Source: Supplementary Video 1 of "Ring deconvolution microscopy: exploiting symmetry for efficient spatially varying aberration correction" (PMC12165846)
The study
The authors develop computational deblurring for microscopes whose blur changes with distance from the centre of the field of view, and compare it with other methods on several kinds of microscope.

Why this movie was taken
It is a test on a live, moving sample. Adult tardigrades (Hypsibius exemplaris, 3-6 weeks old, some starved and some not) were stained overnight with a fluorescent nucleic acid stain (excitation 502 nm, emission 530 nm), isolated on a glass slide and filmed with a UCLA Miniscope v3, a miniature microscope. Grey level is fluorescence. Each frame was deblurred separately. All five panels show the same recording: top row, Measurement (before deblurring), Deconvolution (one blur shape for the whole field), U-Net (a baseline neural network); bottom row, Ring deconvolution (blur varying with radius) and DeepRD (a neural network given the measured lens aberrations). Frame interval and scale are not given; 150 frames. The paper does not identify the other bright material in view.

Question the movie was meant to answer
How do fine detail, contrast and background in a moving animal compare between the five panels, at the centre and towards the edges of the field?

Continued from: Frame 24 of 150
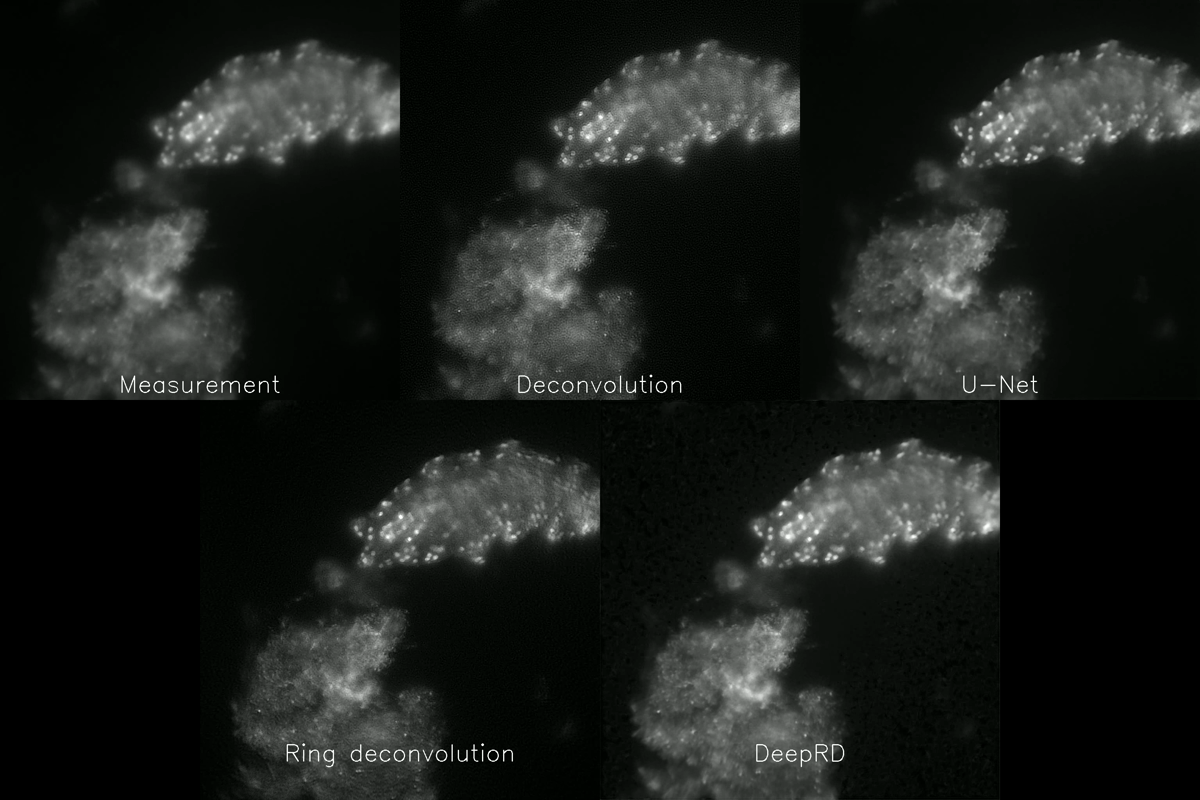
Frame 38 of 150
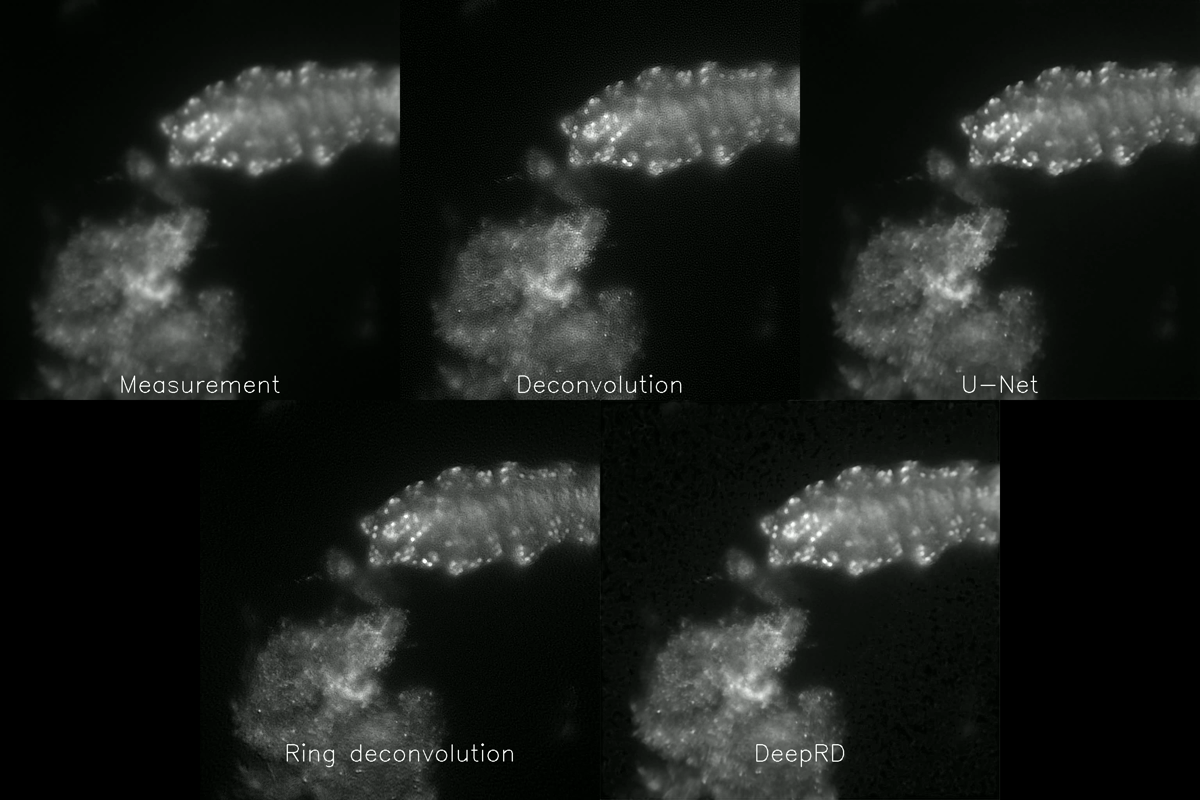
The tardigrade keeps stepping with legs on its concave flank but gains little ground, while its trunk uncurls. The rearmost nuclei-tipped leg drifts back over about eight frames, snaps forward again within two, then drifts back once more. The lobe ahead of it jumps forward a couple of frames later, and a third near the field edge after that. Such back-to-front waves of leg swings are typical of walking *H. exemplaris* (PMC11410187). The fast phase is probably the lifted swing and the slow return the power stroke. Yet the rear creeps forward only until about frame 30 and then stops, so the feet may be slipping on the glass or the animal may be blocked beyond the field. On agarose that is too stiff, these animals often lose their grip and cannot walk (PMC11410187).

The arch flattens, most clearly in the last few frames, so muscles on the concave flank are probably relaxing as body-fluid pressure restores length. Transverse bands now lie nearly square across the trunk. The cluster of stained bodies at the rear keeps its arrangement, so there is little sign of rolling there.

The knob sharpens after shifting slightly with the rear, and a hazy strand now links it to the neighbouring mass, as expected of sticky material. Ring deconvolution and DeepRD separate the bands best.

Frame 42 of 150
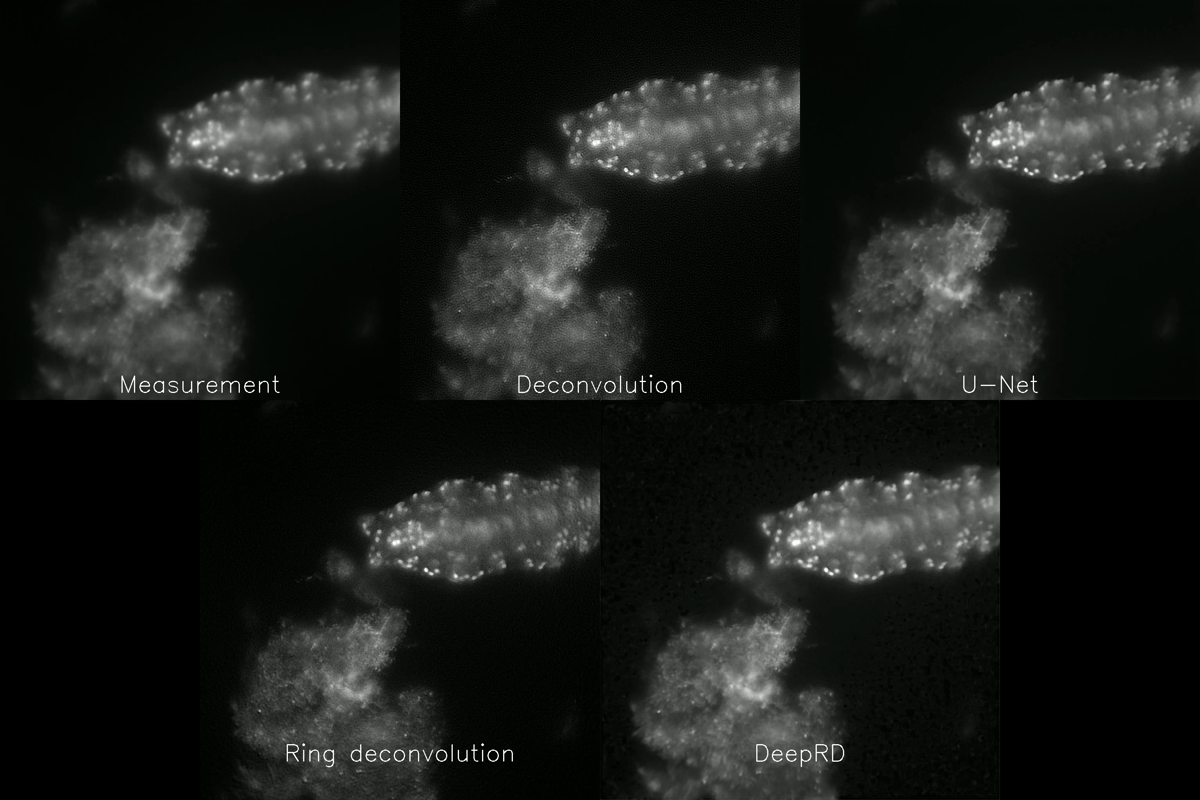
The tardigrade finishes flattening its arch and sags toward the flank that was concave, while its rear tip stays almost fixed. The movement is slight at first and fastest midway through the interval. Muscles on that flank are probably relaxing further as body-fluid pressure pushes the wall outward.

At about the same moment the second leg along that flank swings forward by about a tenth of the body length, so the notch between it and the rearmost leg loses its shape. The rearmost leg stays at the back of its stroke, and its nuclei-tipped point spreads into a low row, perhaps as the leg turns partly out of profile.

The trunk probably also rolls or changes depth. Stained bodies at the rear, elongated and in slanting rows before, now form a more compact, rounded cluster, and transverse bands blur at mid-trunk but persist farther forward. A hazy central band stands out between the nuclei of the two flanks, consistent with gut or another deeper tissue.

The knob and strand hardly move, so they show no sign of being pulled by this movement.

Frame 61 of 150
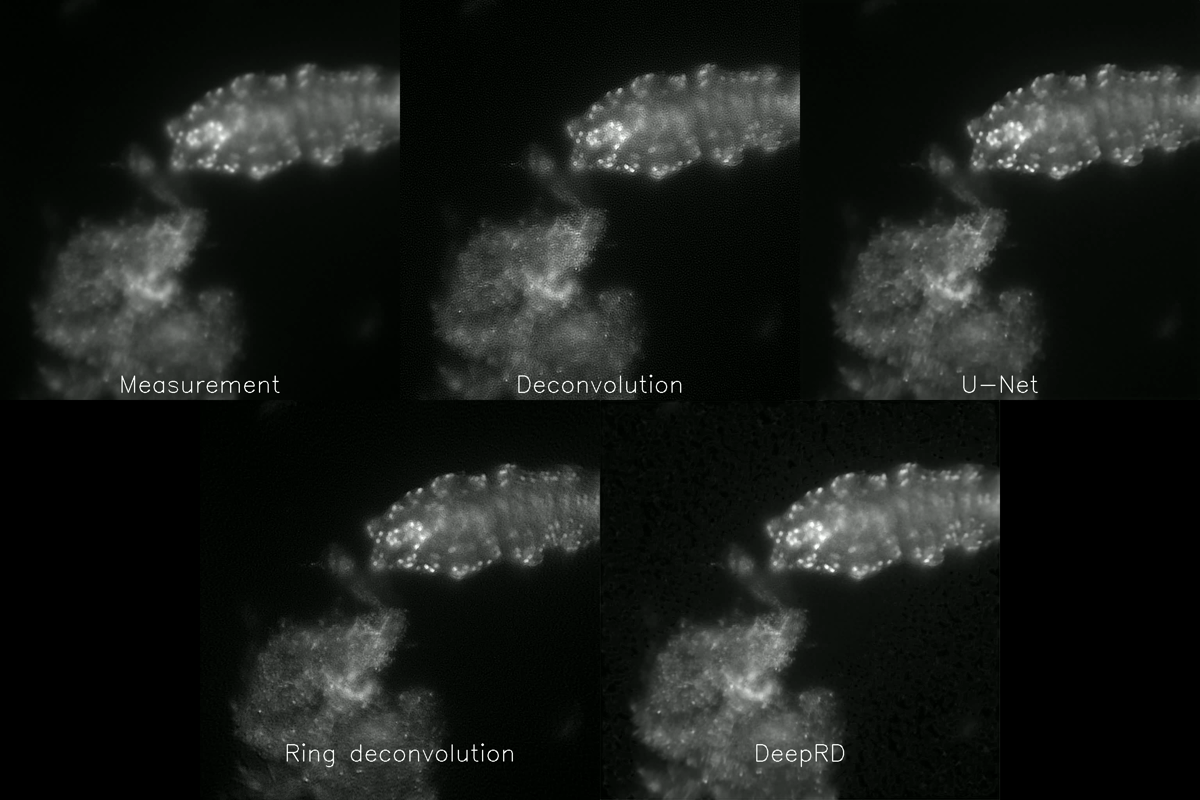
The tardigrade steps in place. The rearmost leg on the previously concave flank swings forward twice more, at frames 42 to 45 and 51 to 54, covering about an eighth of the body length and returning each time. Counting its earlier swings, it repeats about every ten or eleven frames. The leg ahead swings once, around frames 47 to 49, and then rests. Trunk tissue makes no headway and the rear tip barely moves, so these strokes do not propel the body; slipping feet or an obstruction beyond the field would explain that.

The trunk first straightens a little more, lying long and slim, then quickly bends toward the stepping flank at frames 52 to 53, as the second swing begins, and holds the bend. Longitudinal muscles on that flank are probably shortening once more, perhaps as part of the same motor action.

As the trunk bends, the stained cluster at the rear brightens and rearranges from a slanting group into a loose ring, while transverse bands sharpen ahead of it. Slight rolling or a focus change could do this. Storage cells or internal tissue shifting beneath the epidermis could also rearrange the cluster.

The strand between knob and mass sharpens, but no clear link from the knob to the trunk is visible, so nothing shows the rear to be tethered.

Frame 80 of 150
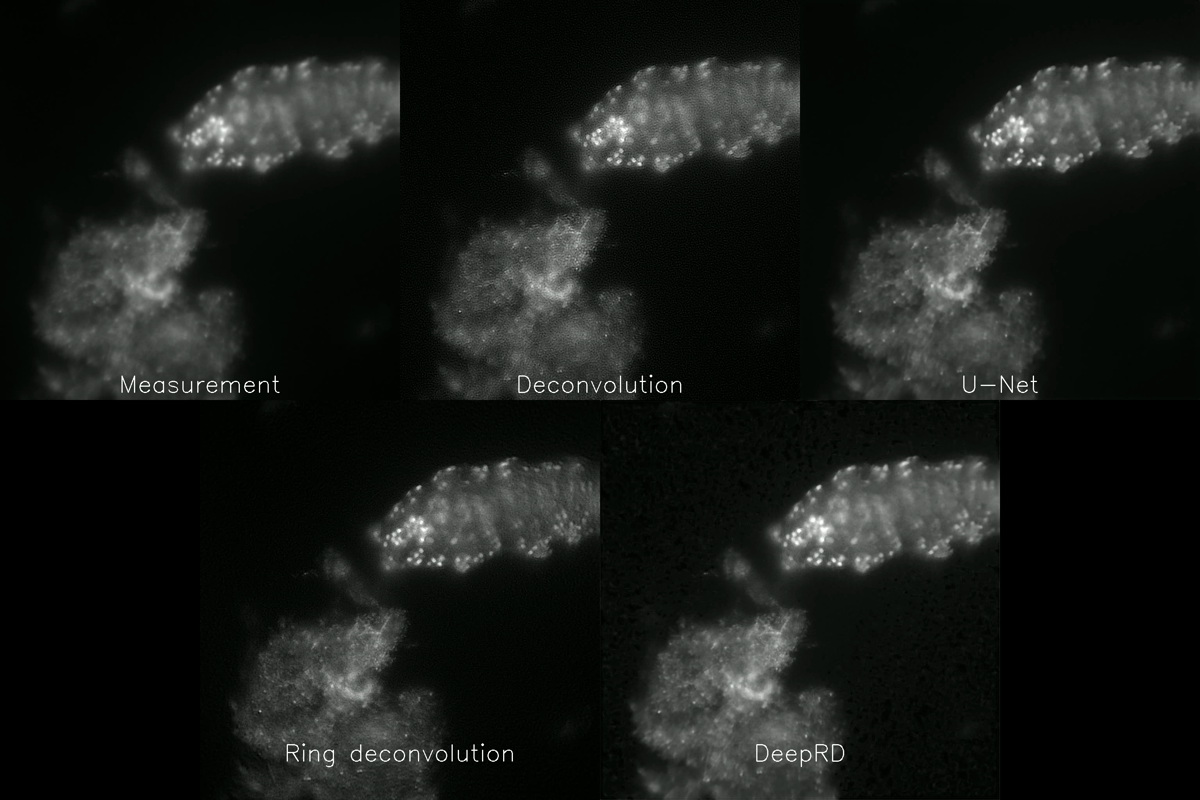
The tardigrade goes on stepping in place with its trunk held bent. The rearmost leg on the concave flank swings forward and back twice, at about frames 62 to 66 and 73 to 76, and as it returns the second time the leg ahead swings forward. Neighbouring legs that take turns match the rule found in walking *H. exemplaris*, in which a leg's swing is held back until its neighbour is down (PMC11410187). The trunk still makes no headway.

Its one quick adjustment comes during the first swing, when it shifts toward the convex flank; after that it largely keeps its posture. Longitudinal muscles on the concave side are therefore probably staying partly shortened, although resistance beyond the field edge could also hold the bend.

With the shift, the stained cluster at the rear opens from a loose ring into a wider patch of separate bodies, and a dim, rounded structure appears just ahead of it, fading somewhat by the end. A slight roll or depth change is likely, bringing part of the gut or the ovary above it into view; displacement by body fluid could also contribute. The patch then keeps its general arrangement, so free circulation of storage cells is not evident.

The gap between rear and knob widens slightly without a visible strand stretching across it.

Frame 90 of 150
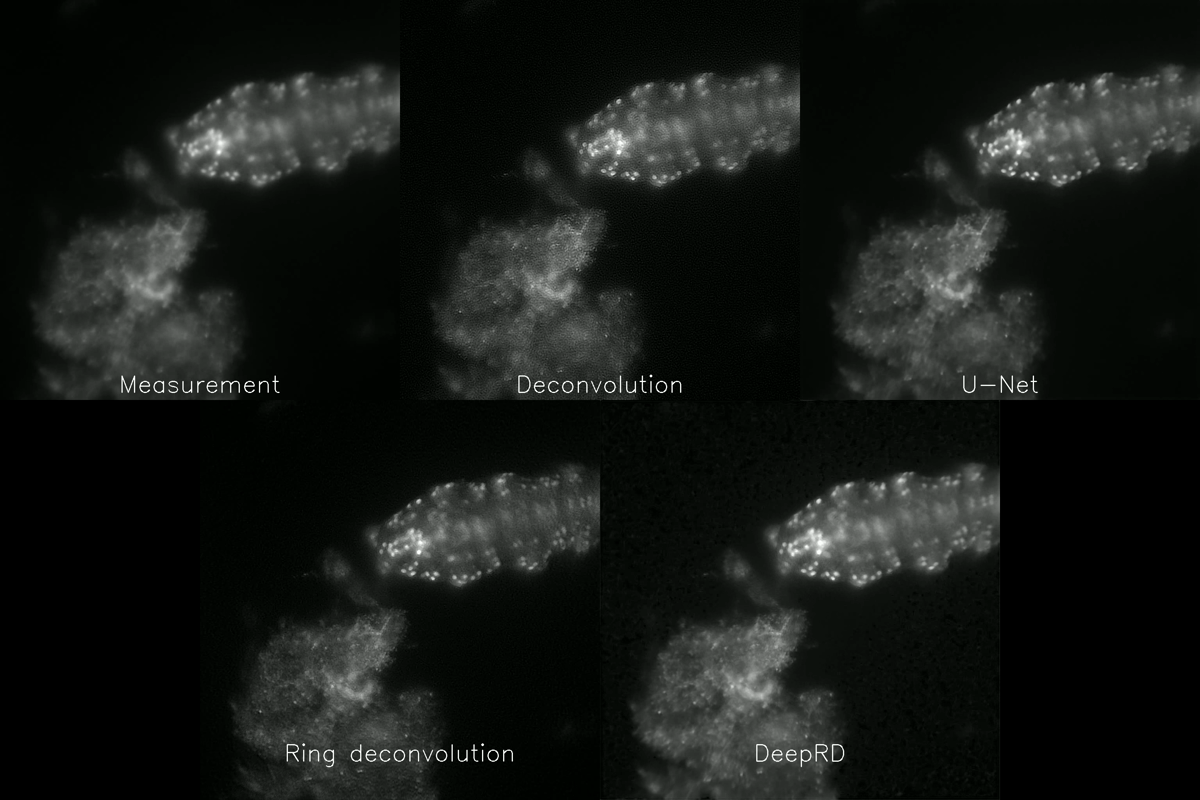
The tardigrade relaxes out of its held bend: the arched flank flattens and the trunk sags toward the previously concave side, while the rear tip stays nearly fixed. The movement is slight at first and clearest in the last few frames, much like the earlier flattening. Longitudinal muscles on the concave flank are probably relaxing as body-fluid pressure pushes the wall outward, perhaps with some shortening opposite, where the margin becomes more scalloped.

Stepping on the concave flank slows. The second leg swings forward once, at about frames 85 to 87, and begins to drift back as the trunk sags, while the rearmost leg makes only small movements and spreads outward.

Inside, the transverse bands fade at mid-trunk while hazy patches appear along the midline, and the rear cluster draws together again. A similar combination accompanied the earlier flattening, so internal appearance probably changes with posture, through a slight roll or depth change or through gut and storage cells being displaced. Separate nuclei along the lower-lying flank remain clearest in Ring deconvolution and DeepRD. The knob does not respond.

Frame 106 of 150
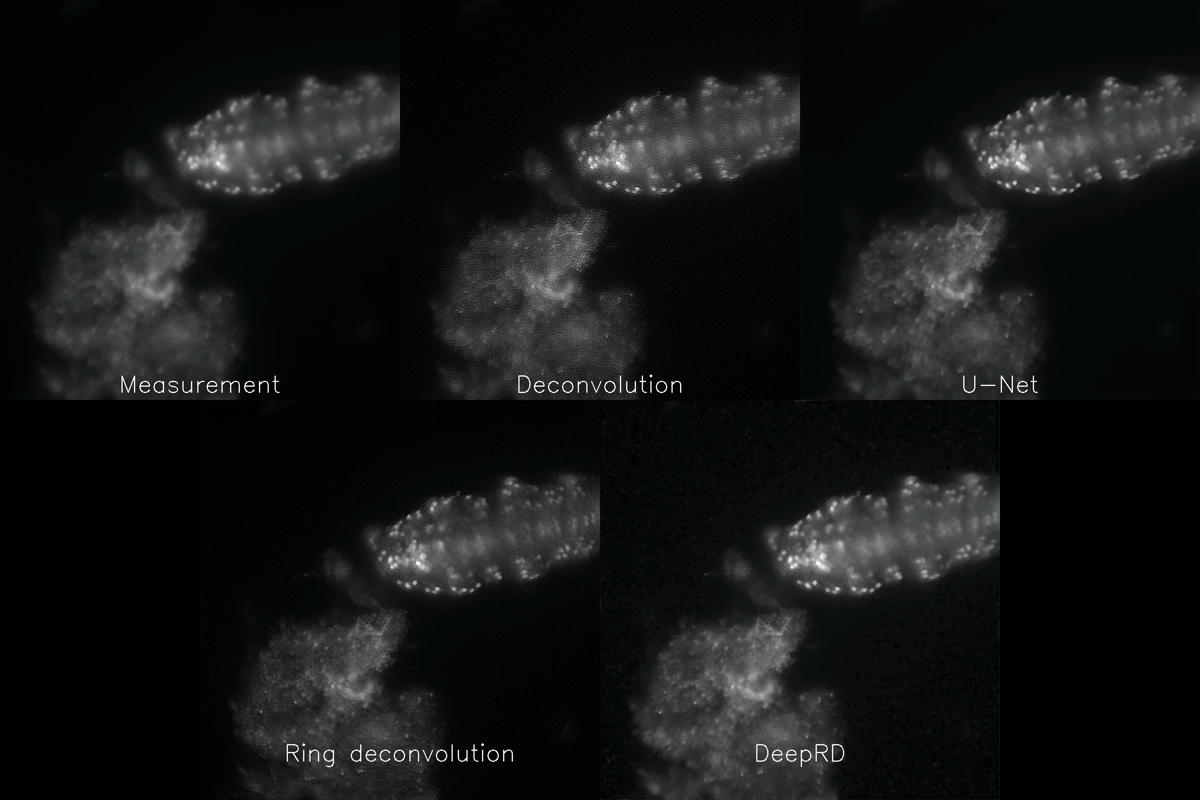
The tardigrade's visible stepping shifts to the opposite flank as its trunk goes on relaxing. The legs on the formerly concave flank now stay still, while the prominent nuclei-lined bump on the scalloped flank moves forward and back, once at about frames 93 to 98 and again, less far, around frame 105. After each return, another bump near the field edge stands out more strongly, so neighbouring legs are probably taking turns. The switch could be a real change of side, or a slight roll that brings this row of legs into profile.

The trunk sags further toward the formerly concave flank, with its rear tip almost fixed and most of the movement midway. The two lobes on that flank flatten into a low row of nuclei and the notch between them nearly fills, so muscles there are probably longer now and body-fluid pressure is pushing the wall out.

Inside, hazy patches along the midline line up into regularly spaced transverse bands, while the rear cluster dims and becomes less compact. Bands sharpening as the trunk flattens weakens my earlier link between flattening and their fading; depth or roll probably matters more than bending. The knob and mass stay put.

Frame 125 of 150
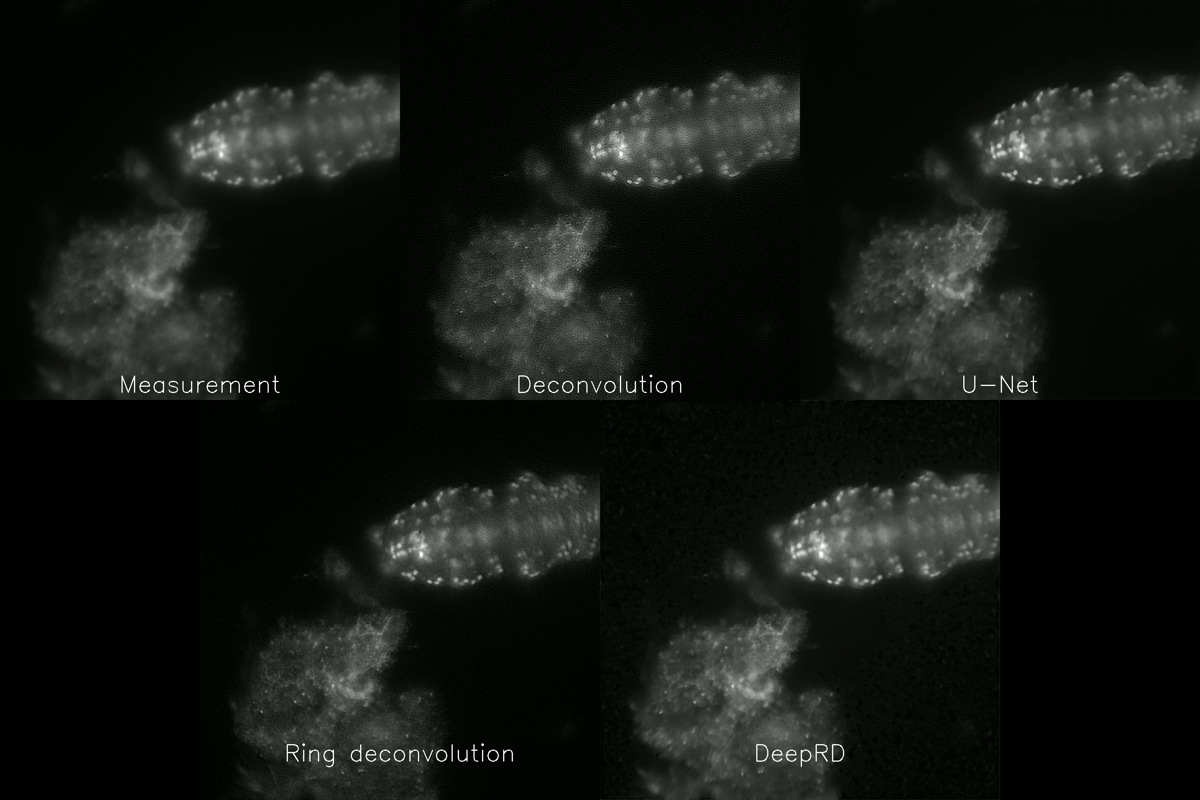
The tardigrade makes a short trunk swing and then takes another step with a leg on its scalloped flank. The trunk tips toward that flank within a few frames and its forward part then partly settles back, while the stained tissue near the rear makes no headway. Longitudinal muscles on the two sides are probably trading tension, with fluid pressure restoring shape between contractions.

As the swing begins, the rounded knob at the rear corner is drawn in, and it is out again a few frames later. A hind leg withdrawing and extending would do this, although a turn out of focus could look similar. Late in the interval the prominent bump on the scalloped flank moves forward again and stays there, broad and lined with nuclei. On the opposite flank two low lobes and their notch return but do not cycle.

The stained cluster becomes brighter and more compact, so a slight roll or depth change probably accompanies the movement. The midline bands persist and are spaced more closely than the legs, which argues against one structure per leg pair, such as ganglia. Epidermal rows or gut remain possible. The loose knob and the mass stay put.

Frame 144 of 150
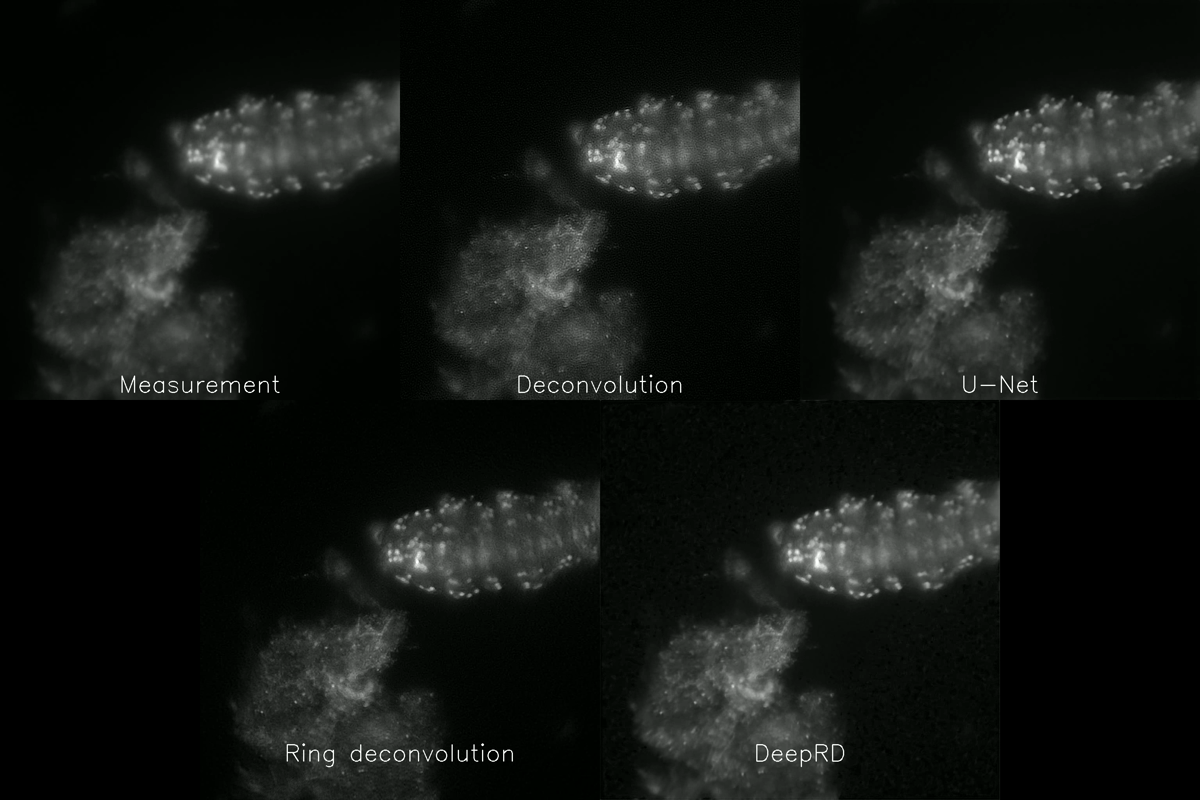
The tardigrade steps with successive legs on its scalloped flank while its trunk stays where it is. Early on, the forward-held leg returns rearward; as it does so, the leg behind it swings forward by about a tenth of the body length within two or three frames, then drifts back over about seven. A third bump near the field edge stands out while that leg drifts back. Neighbouring legs are thus taking turns, as in walking, but trunk tissue shifts by no more than about a fiftieth of the body length, so slipping or a blocked path again seems likely.

The scalloped flank ends with three fairly evenly spaced, nuclei-lined bumps. Their spacing and independent movement make them probably the three lateral legs of this side, although no claws show. At the rear, the rounded corner knob is drawn in midway and comes out again near the end, probably a hind leg moving too.

The opposite flank bows outward along its row of nuclei and its lobes do not cycle. The rear cluster condenses into a brighter, angular patch, so slight rolling, a change in depth or shifting internal tissue probably accompanies the stepping. The transverse bands persist; loose knob and mass stay put.

